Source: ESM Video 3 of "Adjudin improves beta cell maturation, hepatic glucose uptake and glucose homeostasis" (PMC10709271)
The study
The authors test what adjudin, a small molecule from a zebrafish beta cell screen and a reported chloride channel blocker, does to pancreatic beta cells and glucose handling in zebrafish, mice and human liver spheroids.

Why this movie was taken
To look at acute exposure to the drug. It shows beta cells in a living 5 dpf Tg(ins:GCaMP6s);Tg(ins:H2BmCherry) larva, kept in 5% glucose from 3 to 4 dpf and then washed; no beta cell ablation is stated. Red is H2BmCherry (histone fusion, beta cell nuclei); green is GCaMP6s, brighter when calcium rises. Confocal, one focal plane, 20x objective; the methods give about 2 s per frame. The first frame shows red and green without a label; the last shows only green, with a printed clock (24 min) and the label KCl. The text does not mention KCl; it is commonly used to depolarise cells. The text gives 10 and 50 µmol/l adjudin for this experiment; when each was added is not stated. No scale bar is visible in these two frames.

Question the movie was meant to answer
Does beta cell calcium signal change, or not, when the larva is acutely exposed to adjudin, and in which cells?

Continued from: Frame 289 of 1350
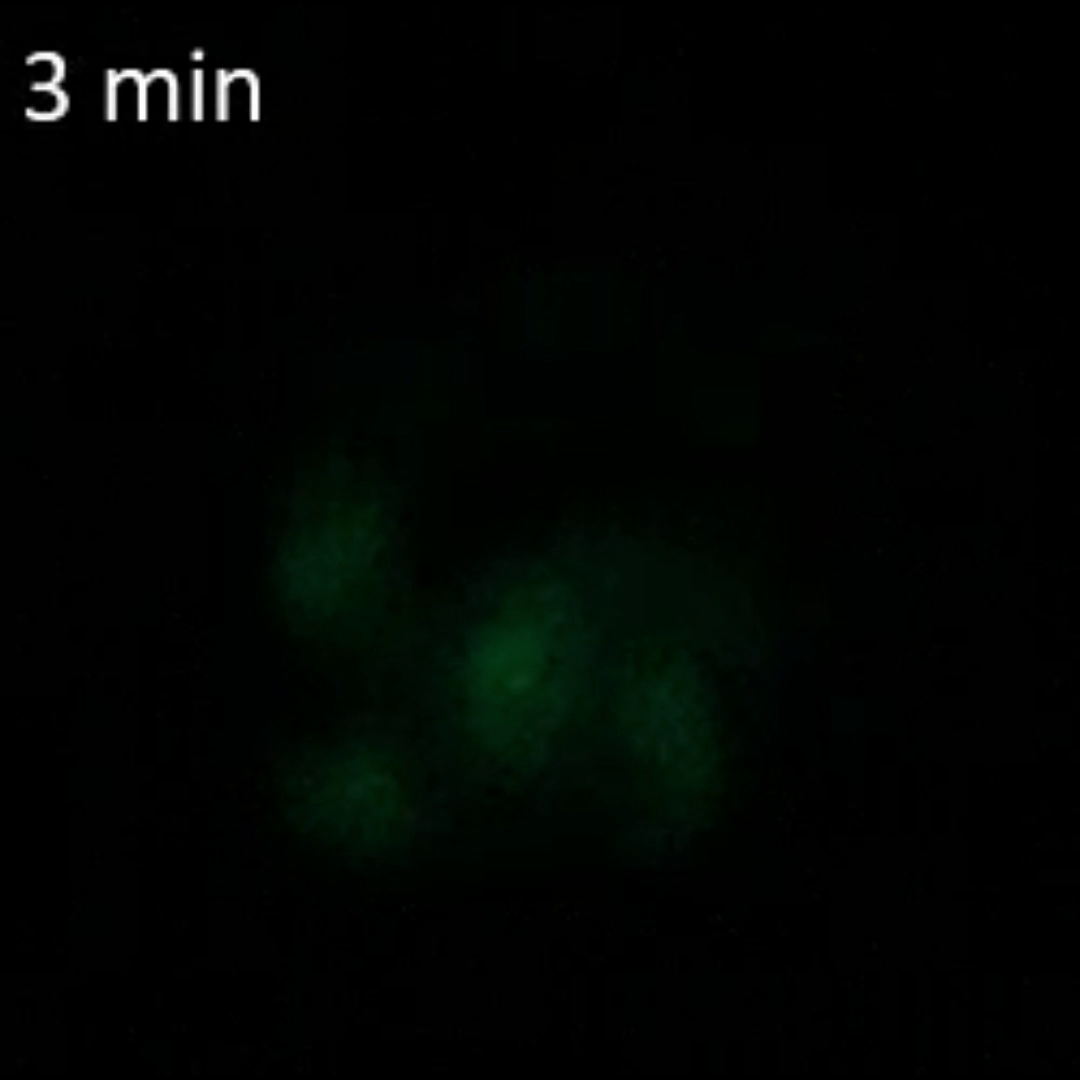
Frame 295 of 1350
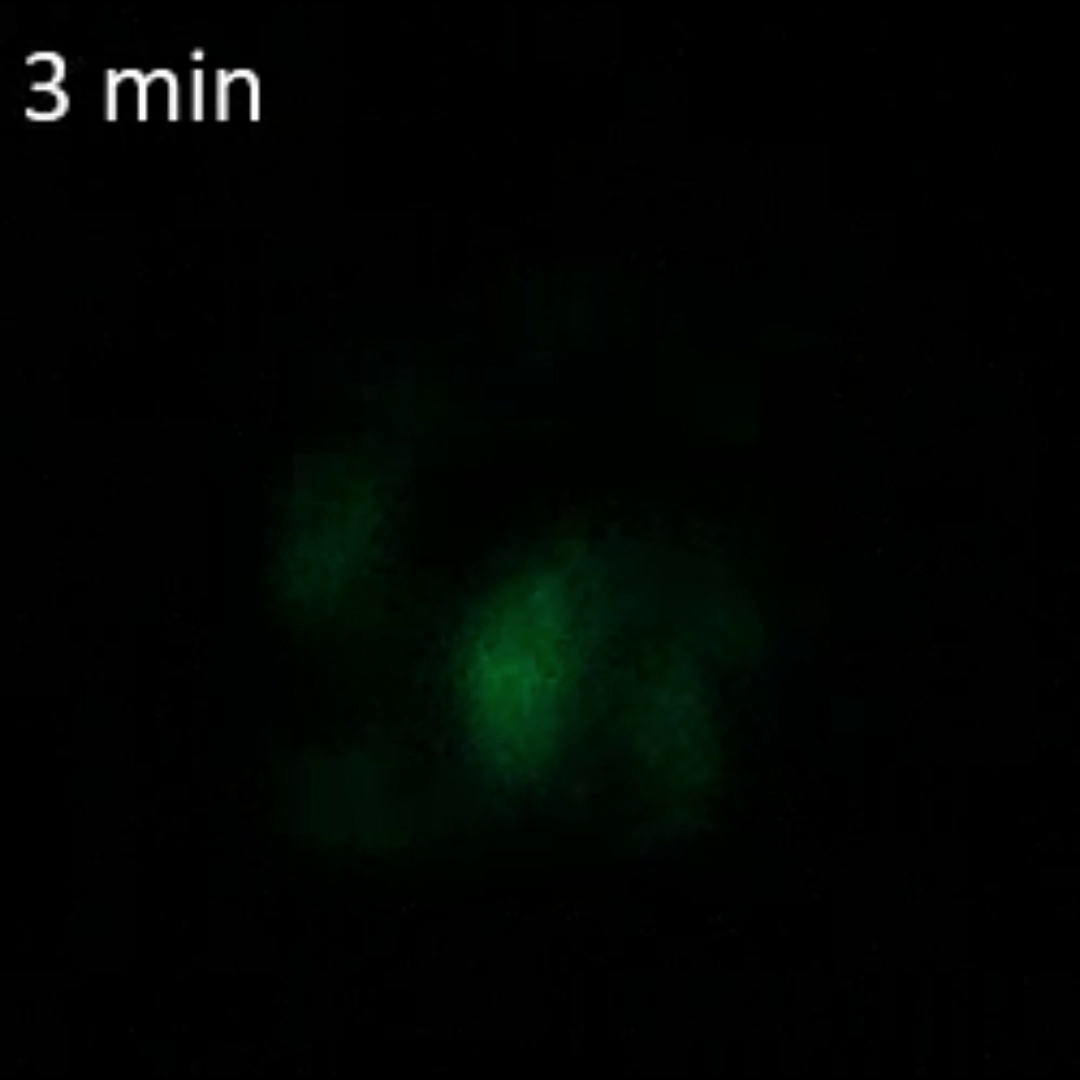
The central beta cell is probably strengthening its second calcium elevation, about a minute and a half after its first one subsided. Its GCaMP6s signal rises from modestly above its neighbours to well above them between successive images, about seven seconds apart, and the brightness spreads from a small core through most of the cell body. Renewed voltage-gated calcium entry would fit both the speed and the spread. If so, this cell is repeatedly active at baseline while the others stay quiet, much as in its first transient.

The neighbours do not join in: the elongated cell beside it and the intermediate edge cell hold about level, and the edge cell on the near side fades to a haze. That makes an islet-wide stimulus unlikely. The near cell's fading, with a faint gain at the far end, shows that part of this step is again a focal shift that favours the central cell, so the true rise is probably smaller than it looks. The clock still reads 3 min with no drug named, so adjudin need not be involved.

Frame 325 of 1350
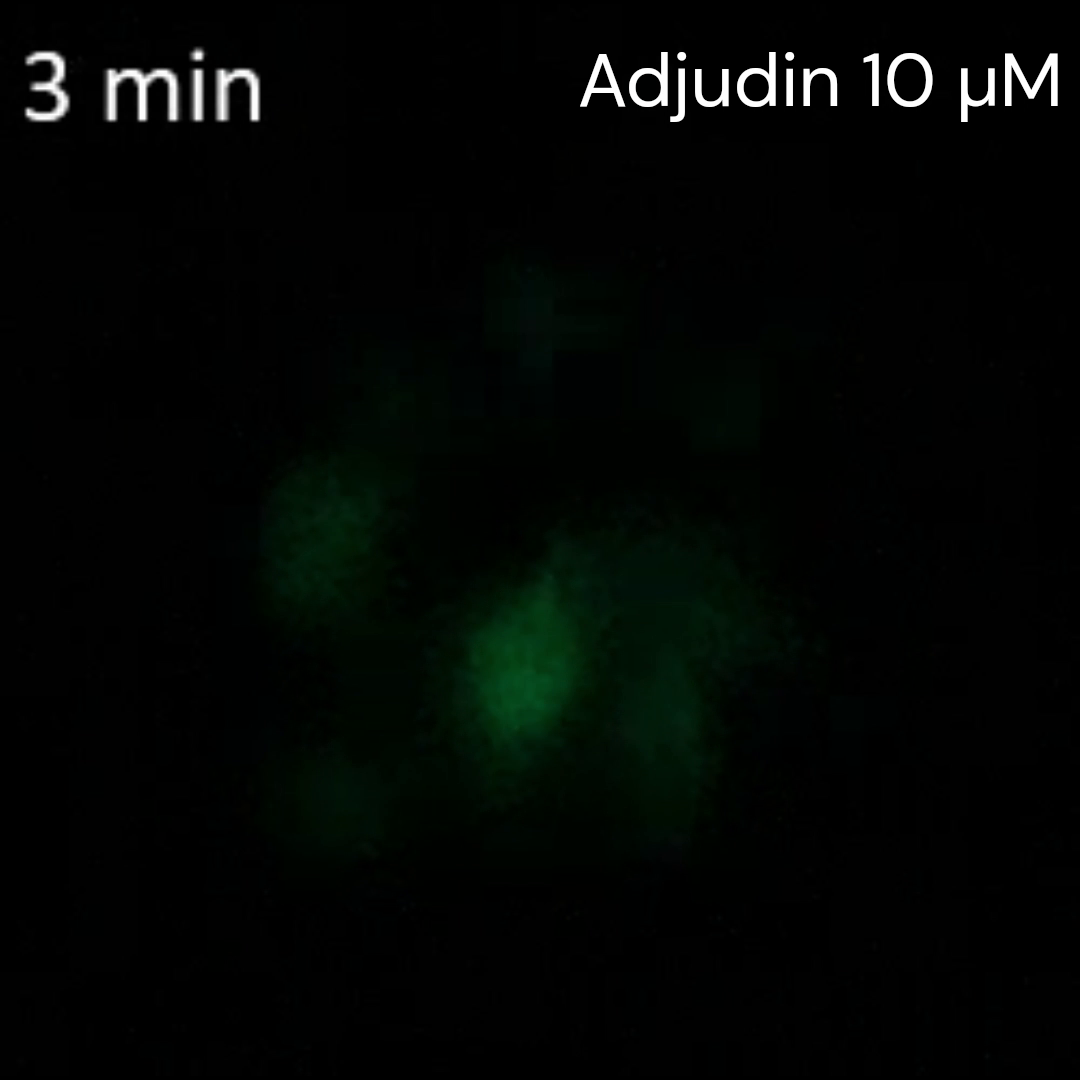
The beta cells show no clear first response as 10 µmol/l adjudin is introduced: the label appears just after the last note, and for roughly the next half minute the islet behaves much as it did before. The central cell's GCaMP6s signal dips by about a third and then almost recovers, staying the brightest, while its flanking neighbours and the intermediate edge cell remain weak and roughly level.

The dip is within this cell's earlier baseline swings, and its changing outline keeps tissue movement in play, so I would not read it as chloride channel block lowering calcium. Nor is there a surge suggesting abrupt depolarisation or store release. The label gives the time of addition, not of arrival: the drug probably still has to cross the larva's skin and tissues to reach the islet, so an early lack of effect says little.

The central cell's second elevation has not kept climbing, but it has been sustained across the drug addition.

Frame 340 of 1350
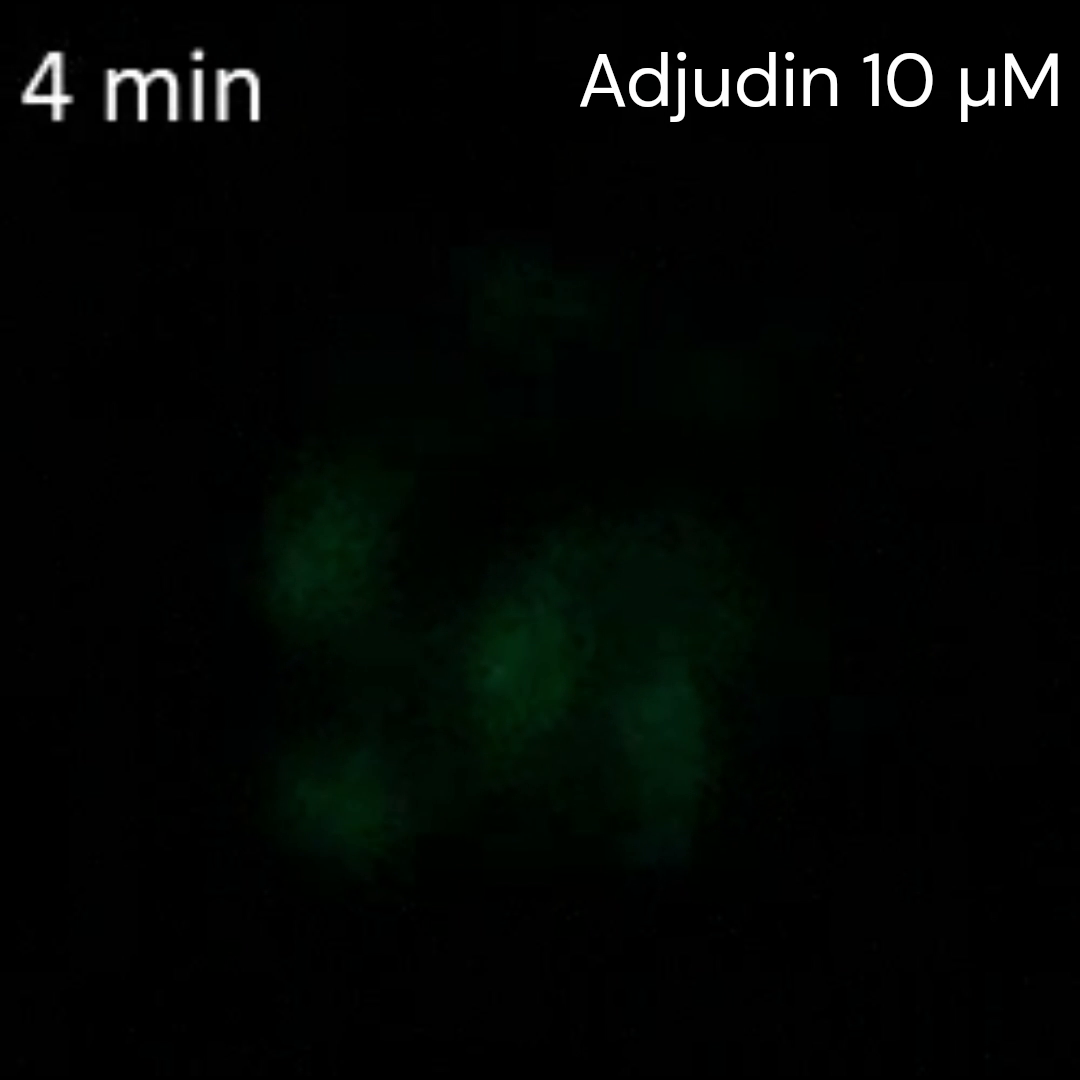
The islet has probably shifted in focus rather than lost calcium, less than a minute after the 10 µmol/l adjudin label appeared. The central beta cell's GCaMP6s signal drops by nearly half between successive images and then stays lower. In the same image the edge cell that had faded to a haze gains signal, and part of the former pair becomes slightly clearer, while the intermediate edge cell barely changes. This is the reciprocal pattern seen at baseline.

The central cell is still about half again as bright as it was at baseline with the near edge cell this bright, so its second elevation has probably not ended. Its first, untreated elevation ended over several images, with the edge and far-end cells nearly steady, so this abrupt drop does not look the same. Chloride channel block could hasten repolarisation, but nothing here requires it. The small gains elsewhere do not amount to an islet-wide calcium rise, and the still visible cells argue against general suppression. A lasting loss of the central cell's signal would be stronger evidence for adjudin.

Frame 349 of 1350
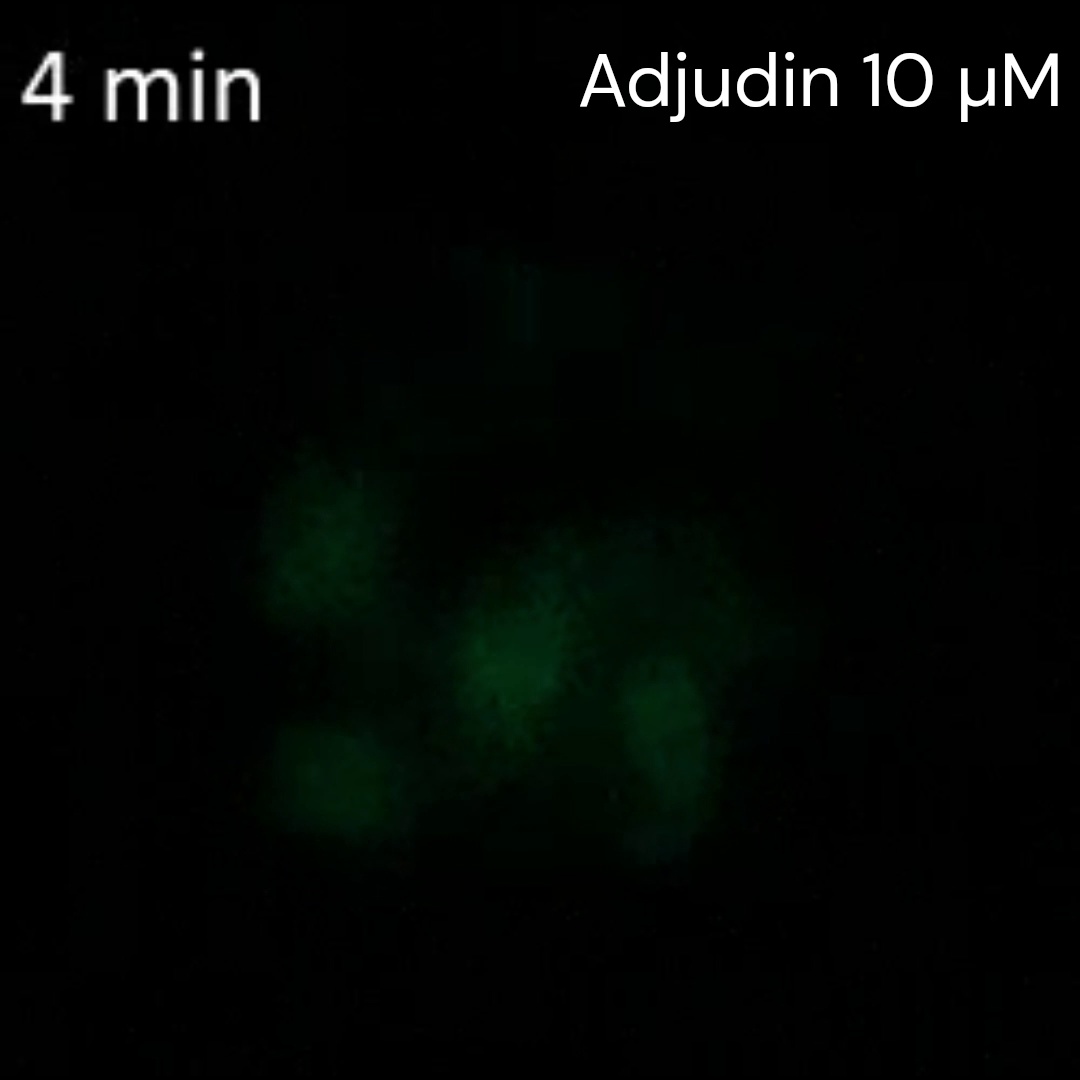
The central beta cell has not fallen silent under 10 µmol/l adjudin. Its GCaMP6s signal jumps well above every neighbour for a single image, lasting about seven seconds, and then falls back, ending only slightly brighter than it began. A short burst of voltage-gated calcium entry would have to rise and clear very quickly for this sensor to show it.

Movement is more likely. As the central cell flares, the edge cell on the near side fades and then returns, and a far-end cell strengthens slightly before dropping out of view, the same trade between the two ends seen before. The intermediate edge cell does not change, so neither bleaching nor an islet-wide calcium response fits.

The flare suggests that the central cell's calcium was still raised and that the cell had partly left the focal plane. That weakens the idea that adjudin had quieted it, and no other cell shows a clear, sustained change that could be assigned to the drug.

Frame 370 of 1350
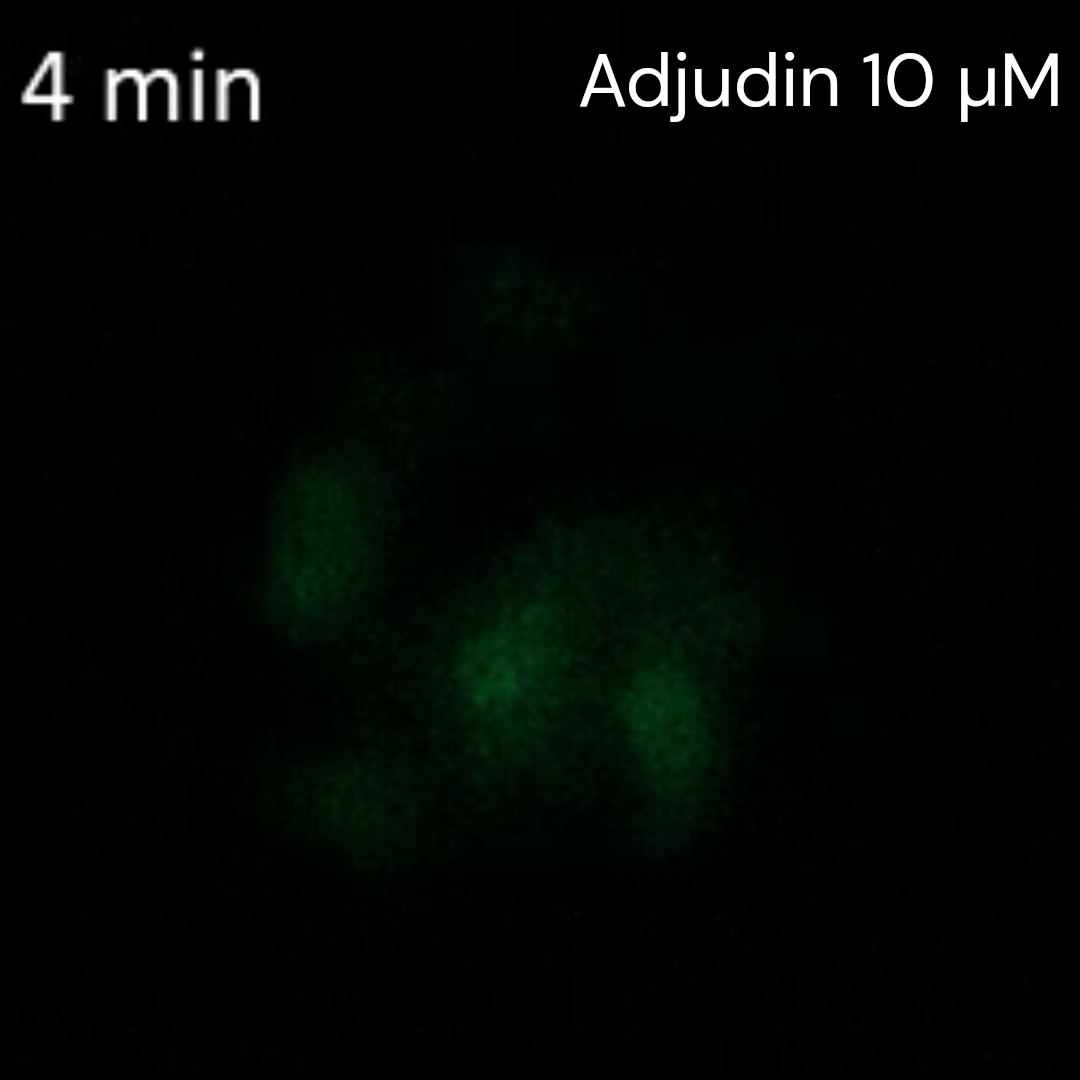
One of the former bright pair may be taking up more calcium under 10 µmol/l adjudin, but the islet as a whole is not responding. The elongated cell beside the central cell gains GCaMP6s signal gradually over roughly 25 seconds until it nearly matches the central cell, which holds about level. The intermediate edge cell is also steady, so the rise is confined to one cell. Slow net calcium entry in that cell could explain it. Drift into focus is less likely, because earlier the elongated cell tended to brighten with the near-side edge cell, which here becomes weaker and more diffuse by the end as a far-end cell returns faintly.

Sustained signal in the central cell and a gain in its neighbour argue against rapid general suppression. Neither exceeds the baseline swings enough to assign it to the drug.

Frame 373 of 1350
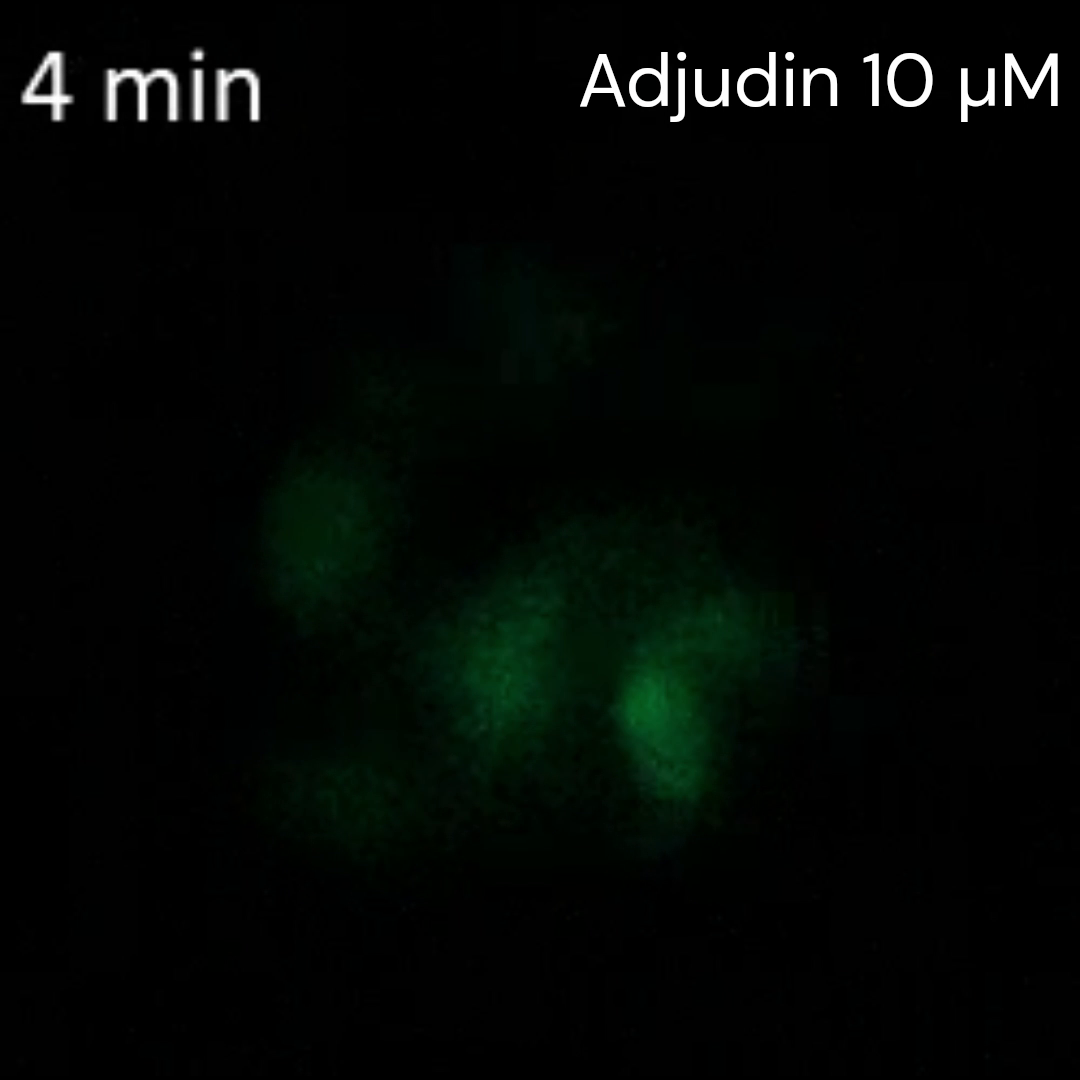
Both members of the former bright pair are probably starting a calcium elevation under 10 µmol/l adjudin. After creeping up through the last interval, the elongated cell's GCaMP6s signal overtakes the central cell between one image and the next, about seven seconds apart, and most of its body brightens. The adjoining partner, nearly invisible until now, rises by almost as much and more than doubles. That change of pace favours voltage-gated calcium entry over slow drift, because threshold channel opening would turn a gradual depolarisation into a sharp rise, and the joint rise suggests the two may be coupled.

Focus contributes little here: the near-side edge cell fades only slightly, the far-end cells barely change, and the central cell gains a little even as its core becomes less distinct.

The intermediate edge cell does not join in, so this is not an islet-wide response. At baseline the central cell rose just as abruptly without the drug, so timing alone cannot credit adjudin.

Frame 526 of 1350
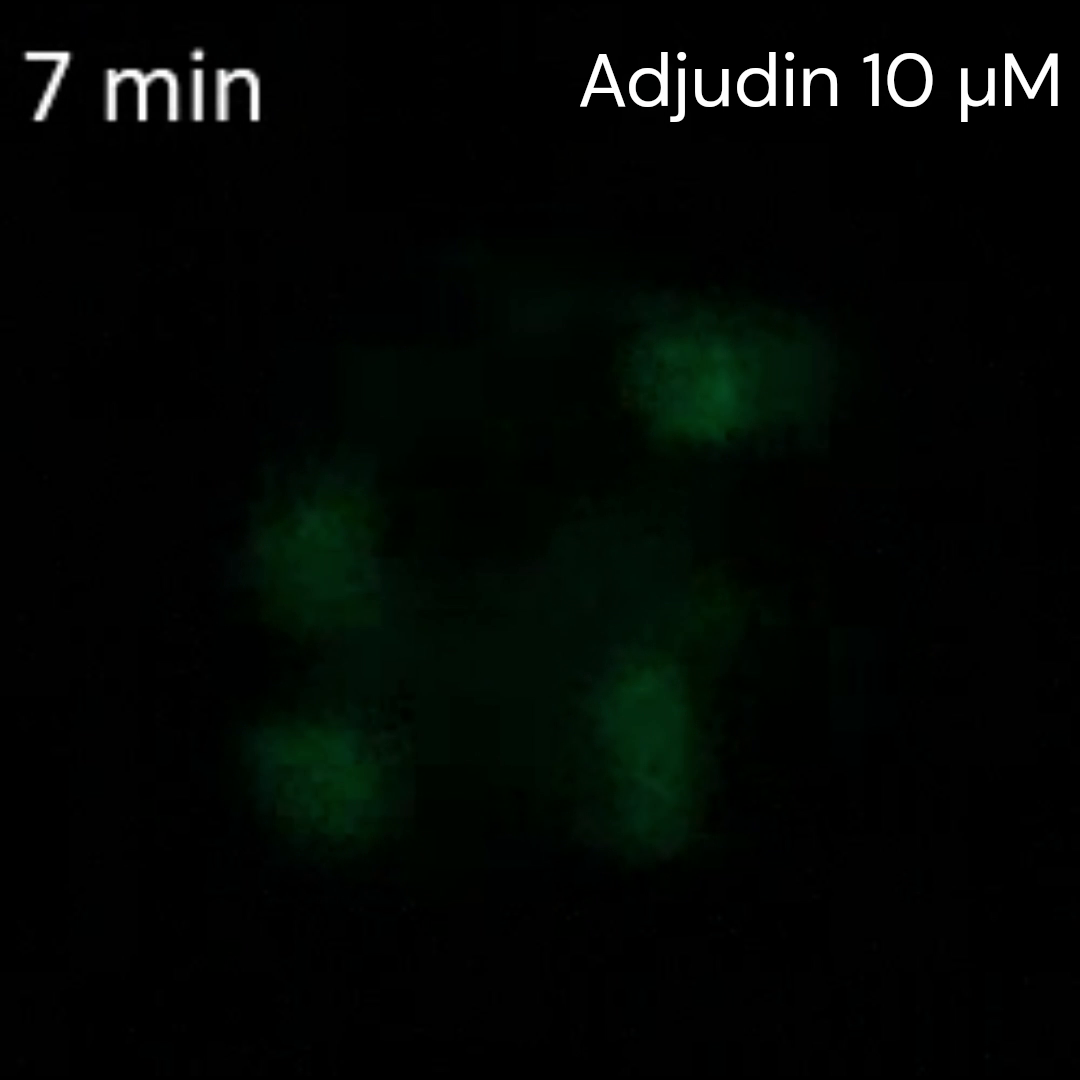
The islet has very probably moved from single-cell activity to a broader calcium rise, roughly two minutes after the 10 µmol/l adjudin label appeared. Within about half a minute GCaMP6s brightens strongly in both members of the pair and the neighbour of the intermediate edge cell toward the far end, and roughly doubles in the intermediate cell itself. A far-end cell peaks slightly later, as the pair declines. Most then fade over two minutes, the central cell nearly vanishes, and a cell on the other side of the far end, only faint at baseline, flares abruptly near the end. The near-side edge cell takes no clear part.

Staggered voltage-gated entry and clearance would fit. The far-end cells reach at least five times their brightest baseline level, well beyond what focal swings produced there, without a matching loss at the near edge. A drug effect is therefore plausible, against my simple prediction that chloride channel block lowers calcium; altered metabolism or store release are possible routes. In cancer cells adjudin inhibits mitochondria and lowers ATP (PMC7470106), which could slow calcium clearance. The last, abrupt loss of the far-end cells looks focal, and there is no vehicle comparison here.

The pair's jump, which I treated as local, now looks like the start of this wider activity.

